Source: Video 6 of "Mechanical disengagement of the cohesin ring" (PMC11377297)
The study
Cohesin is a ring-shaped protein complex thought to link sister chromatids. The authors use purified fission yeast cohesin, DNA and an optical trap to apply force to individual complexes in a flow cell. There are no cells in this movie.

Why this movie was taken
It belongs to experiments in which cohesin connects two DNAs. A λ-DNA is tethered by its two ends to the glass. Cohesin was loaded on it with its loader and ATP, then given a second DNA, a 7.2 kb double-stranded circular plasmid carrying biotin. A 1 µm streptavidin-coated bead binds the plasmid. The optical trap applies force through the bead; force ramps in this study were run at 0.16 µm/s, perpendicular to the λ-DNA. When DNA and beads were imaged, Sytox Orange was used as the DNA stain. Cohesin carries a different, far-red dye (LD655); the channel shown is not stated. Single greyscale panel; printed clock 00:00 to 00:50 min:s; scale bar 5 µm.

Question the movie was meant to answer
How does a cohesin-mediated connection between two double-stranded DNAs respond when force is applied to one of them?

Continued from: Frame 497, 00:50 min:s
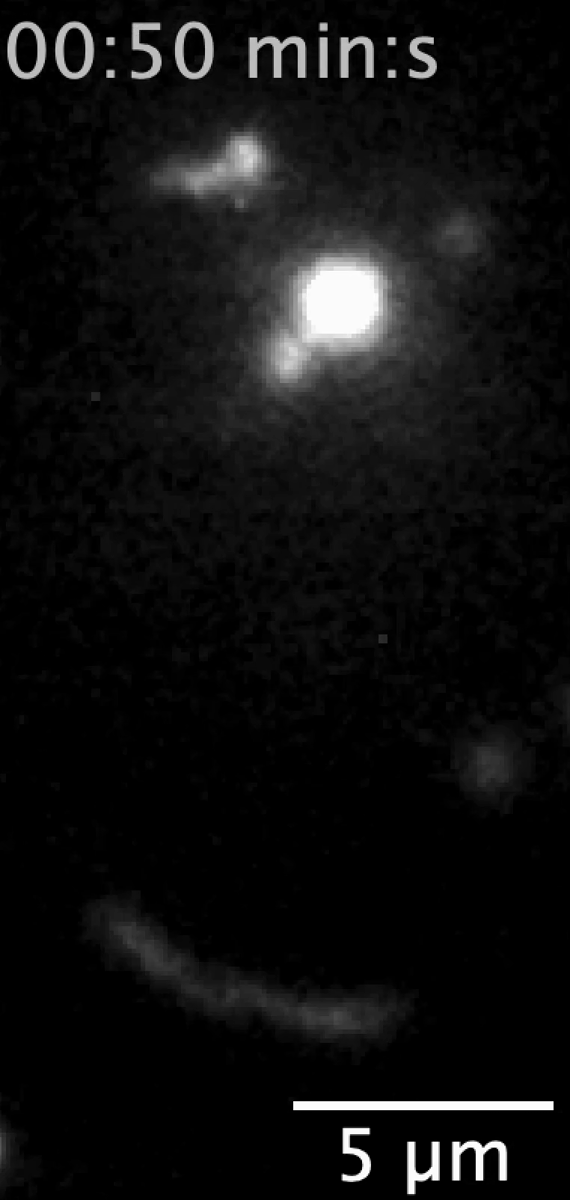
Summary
Cohesin, loaded on a glass-tethered λ-DNA, is thought to hold a second DNA, the bead-bound plasmid. The trap keeps the bead still while the stage carries the glass-anchored DNAs away, starting within the first two or three seconds. At 00:00 the λ-DNA is slack and thermally bent. From about 00:04 it clearly moves past the bead, and by 00:07-00:09 a second arm emerges. Both arms straighten by about 00:22-00:24, while unconnected DNAs still fluctuate. By 00:32 the λ-DNA spans about 17 µm and is thin and straight, so the link bears sustained load. From then until 00:39 the longer arm's glass end is dragged about 1.5-2 µm, while the bead-side link still holds. By 00:40 the link has failed: within about 0.6 s the λ-DNA recoils into one slack strand and the bead springs back. The link does not re-form by 00:50.

Unconnected DNAs and the shorter arm's end move 13-14 µm at a steady 0.27 µm/s, faster than the stated 0.16 µm/s. The companion single-stranded DNA movie also runs at about 0.26 µm/s by its clock, so the difference is not peculiar to this pull.

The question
The movie answers partly. The connection holds while slack is removed (00:07, 00:19) and under tension (00:32, 00:39), then fails abruptly by 00:40. The λ-DNA survives, since one continuous strand remains at 00:50, so failure lay between it and the bead. The authors' legend reads the detachment as rupture of a single cohesin ring. The frames fit that, but neither cohesin nor plasmid is resolved, so plasmid breakage, loss of its bead attachment, or non-specific sticking cannot be excluded. No force readout is shown. Sliding along the λ-DNA is unresolved, because the bead and anchors set both arm lengths, but the link did not visibly run off an end.

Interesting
First, a glass attachment yielded before the bridge did. Until 00:32 both ends of the λ-DNA kept pace with the stage; then the longer arm's end fell behind and moved sideways, and after release it travelled with the stage from its new place. Fairly confident that it moved; whether it peeled or slid is unknown. The link outlasted this attachment's first slip, and the slip must have limited tension in that arm. Fiducials and end-labelled DNA would test it.

Second, the shorter arm lengthened by about a quarter between 00:32 and 00:39, while the longer barely changed. One fixed and one yielding anchor explain this without cohesin slipping, and the longer arm's fluorescence did not fall as it would if DNA were fed across. Moderate confidence, because focus and stain uptake affect the signal. Imaging LD655-cohesin against sequence-specific marks would test it.

Third, the bead sprang back about 0.1 µm at failure, so the link carried real force until then. Fairly confident, though the force needs the trap stiffness. In optical-tweezer work on yeast cohesin, some bridges resisted over 80 pN and others were force-sensitive (PMC6881171). In bulk assays, fission yeast cohesin captured a second DNA only if it was single-stranded, and DNA synthesis then made a stable duplex link (PMC5786502), so how this duplex plasmid is held matters. Calibrated pulls, no-cohesin controls and cohesin with covalently closed interfaces could show what gives way.

